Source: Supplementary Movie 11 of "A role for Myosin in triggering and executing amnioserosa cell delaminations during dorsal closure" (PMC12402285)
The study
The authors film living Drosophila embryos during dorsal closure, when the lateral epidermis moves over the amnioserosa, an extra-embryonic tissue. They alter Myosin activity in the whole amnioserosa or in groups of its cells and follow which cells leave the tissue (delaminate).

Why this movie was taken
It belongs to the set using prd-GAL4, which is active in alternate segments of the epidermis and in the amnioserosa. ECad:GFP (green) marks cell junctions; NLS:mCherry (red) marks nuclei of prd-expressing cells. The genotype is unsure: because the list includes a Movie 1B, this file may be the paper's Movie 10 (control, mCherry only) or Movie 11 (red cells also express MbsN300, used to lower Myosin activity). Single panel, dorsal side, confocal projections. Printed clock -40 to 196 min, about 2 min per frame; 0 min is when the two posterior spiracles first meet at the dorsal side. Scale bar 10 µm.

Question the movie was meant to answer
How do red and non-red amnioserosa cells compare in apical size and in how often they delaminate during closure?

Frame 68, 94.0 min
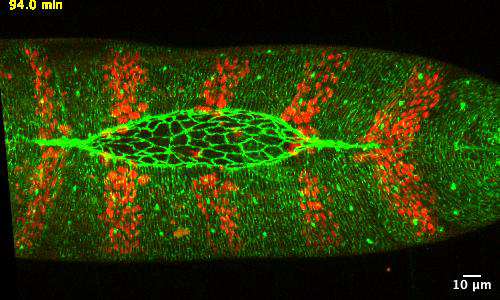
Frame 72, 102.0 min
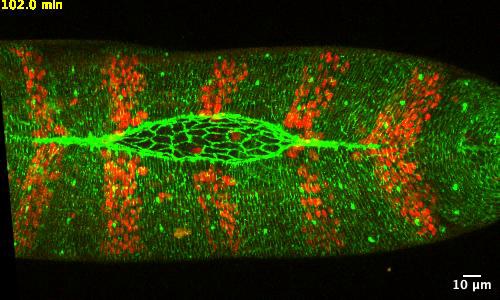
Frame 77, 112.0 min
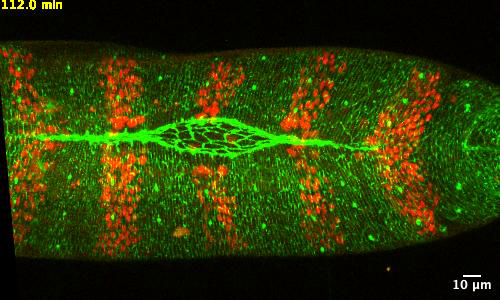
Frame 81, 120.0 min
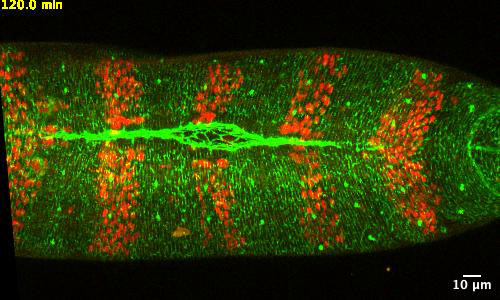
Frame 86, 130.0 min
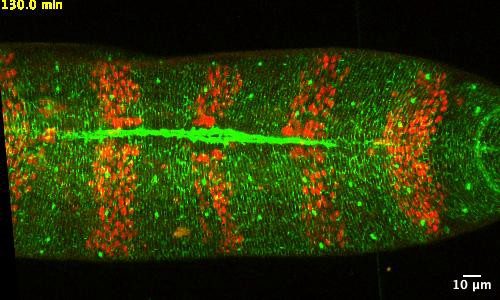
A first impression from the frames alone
The stranded midline group may be internalised marked amnioserosa cells rather than epidermal mixers. From about 88 min, rounded and apparently larger nuclei sit at the stripe ends next to the margin, where marked peripheral amnioserosa nuclei had been overtaken by the epidermis. They form rows at the seam by 108-134 min. As the epidermal stripe later shifts anteriorly, a marked midline group stays behind. The last short E-cadherin fragment lies with it at 182-188 min, as if both belonged to one deeper structure not carried by the epidermis. This would explain why the group did not recoil when the seam broke, and would mean marked amnioserosa cells survive about an hour after closure. Epidermal cells changing neighbours, or marked heart precursors moving with the leading edge, remain possible.

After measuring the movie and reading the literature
Buried amnioserosa nucleus stays as skin slides
In one fly embryo, a nucleus at the edge of a temporary tissue was followed as the advancing skin passed over it; it was still visible at the midline about an hour after closure, and it stayed near its place while the neighbouring stripe of skin slid forward about 20 micrometres.

What could not be tested comes first. These movies are z-projections with no lineage or viability marker, so depth, cell type of every nucleus, and survival remain open.

During dorsal closure the epidermis draws over the amnioserosa, which then disappears inside the embryo. In this movie, best read as the control because Fig. 4A resembles its 0 min frame, a few marked nuclei remain at the midline when the anterior prd stripe later shifts forward. The first reader proposed that they are internalised amnioserosa cells. For one nucleus that is well supported; for the group it is likely but only partly shown.

Three group nuclei were tracked back from frame 112. One reached a peripheral amnioserosa cell without a missed frame, and forward runs agree. A second reached the amnioserosa with five misses. The third was lost in the crowded upper row. By eye, the epidermal margin passes over 2 of 2 trailing nuclei at 42-50 min. A further lower nucleus gave different answers in the two directions, and a further upper one merged. The null control is weak: all nine stripe nuclei stayed outside the amnioserosa, but only three tracks were reliable.

The stranding itself is clear. Between frames 84 and 117 the stripe moved about 38 px (21 um) forward while the tracked nuclei moved 6-12 px backward. Drift cannot do that. Tracked nuclei are mostly 4-6 um across against a median of 2.5-2.8 um for epidermal nuclei, although the ranges overlap. The E-cadherin fragment lies beside the group, but it shortens in place, so a shared structure is not shown. The lower nucleus is still visible about an hour after the opening closes, and dimmer.

In the Rab5DN movie, 2 of 2 tracked nuclei were covered and then lagged behind the stripe. In the RHG miRNA + ctMLCK movie two nuclei lagged only partly and their origin is unclear. Covering is visible in MOESM12 and suggestive in MOESM13, neither of which runs long enough for the rest.

The general process is established. The paper says the tissue is internalised and degenerates, and a supplementary legend mentions internalised amnioserosa under a nearly closed epidermis. A review says the flanks meet above the internalised remnants. I found no report following a single peripheral cell past closure, in open papers only. This is a modest new case of a known process. One caution follows from it: marked nuclei beside a late prd stripe are not necessarily epidermal cells that have mixed.

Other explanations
(a) Epidermal cells changing neighbours: predicts trace-back to leading-edge epidermis and movement with the stripe. The one cleanly traced nucleus fails both; untracked members could still be epidermal. About 0.1 for most of the group. (b) prd-marked heart precursors under the leading edge: would give large nuclei decoupled from the epidermis. The cleanly traced nucleus sits in an amnioserosa cell outline, but other members are not excluded. About 0.15 for most of the group. (c) Hemocytes carrying marked debris: the smooth slow track with steady neighbours argues against it for the tracked nucleus; faster small red objects nearby may be such cells. About 0.05. (d) Identity swap or drift: both directions agree for the lower nucleus and drift cannot move stripe and nucleus oppositely; swaps do affect low2 and the upper row. About 0.05 for the main conclusion.

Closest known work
Nearest opened: PMC9574642 (review, passages), which says the epidermal flanks meet above the internalised remnants of the amnioserosa and that the contact between leading-edge and peripheral amnioserosa cells enlarges. Same principle; left as new: one marked peripheral cell timed from covering to about an hour after closure, and the epidermis moving past it. PMC12402285 (opened): general fate and Fig. S8 legend on internalised amnioserosa; no tracking. PMC10803605 (opened, passages): closure internalises the amnioserosa, integrins hold it to the leading edge; not about late fate. PMC9148979 (opened; none of my search terms found). PMC4740434 and PMC7259718 (openings only): heart precursors migrate to the midline, background for rival (b). Older papers on amnioserosa death are known to me from memory only and did not appear in the search.

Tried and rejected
Half-maximum stripe edge (noisy at f105, f111; replaced by profile correlation). Half-maximum nuclear area (nuclei merge; replaced by blob scale). Upper back-track from f112 (lost after about f90), low2 (directions disagree) and up2 (merged) are not used as proof. Claim that the E-cadherin fragment travels with the group: dropped, since its posterior end is fixed. Claim that MOESM20 shows amnioserosa origin: dropped to suggestive. Static orange object near (180,235) ignored. MOESM10 not usable.

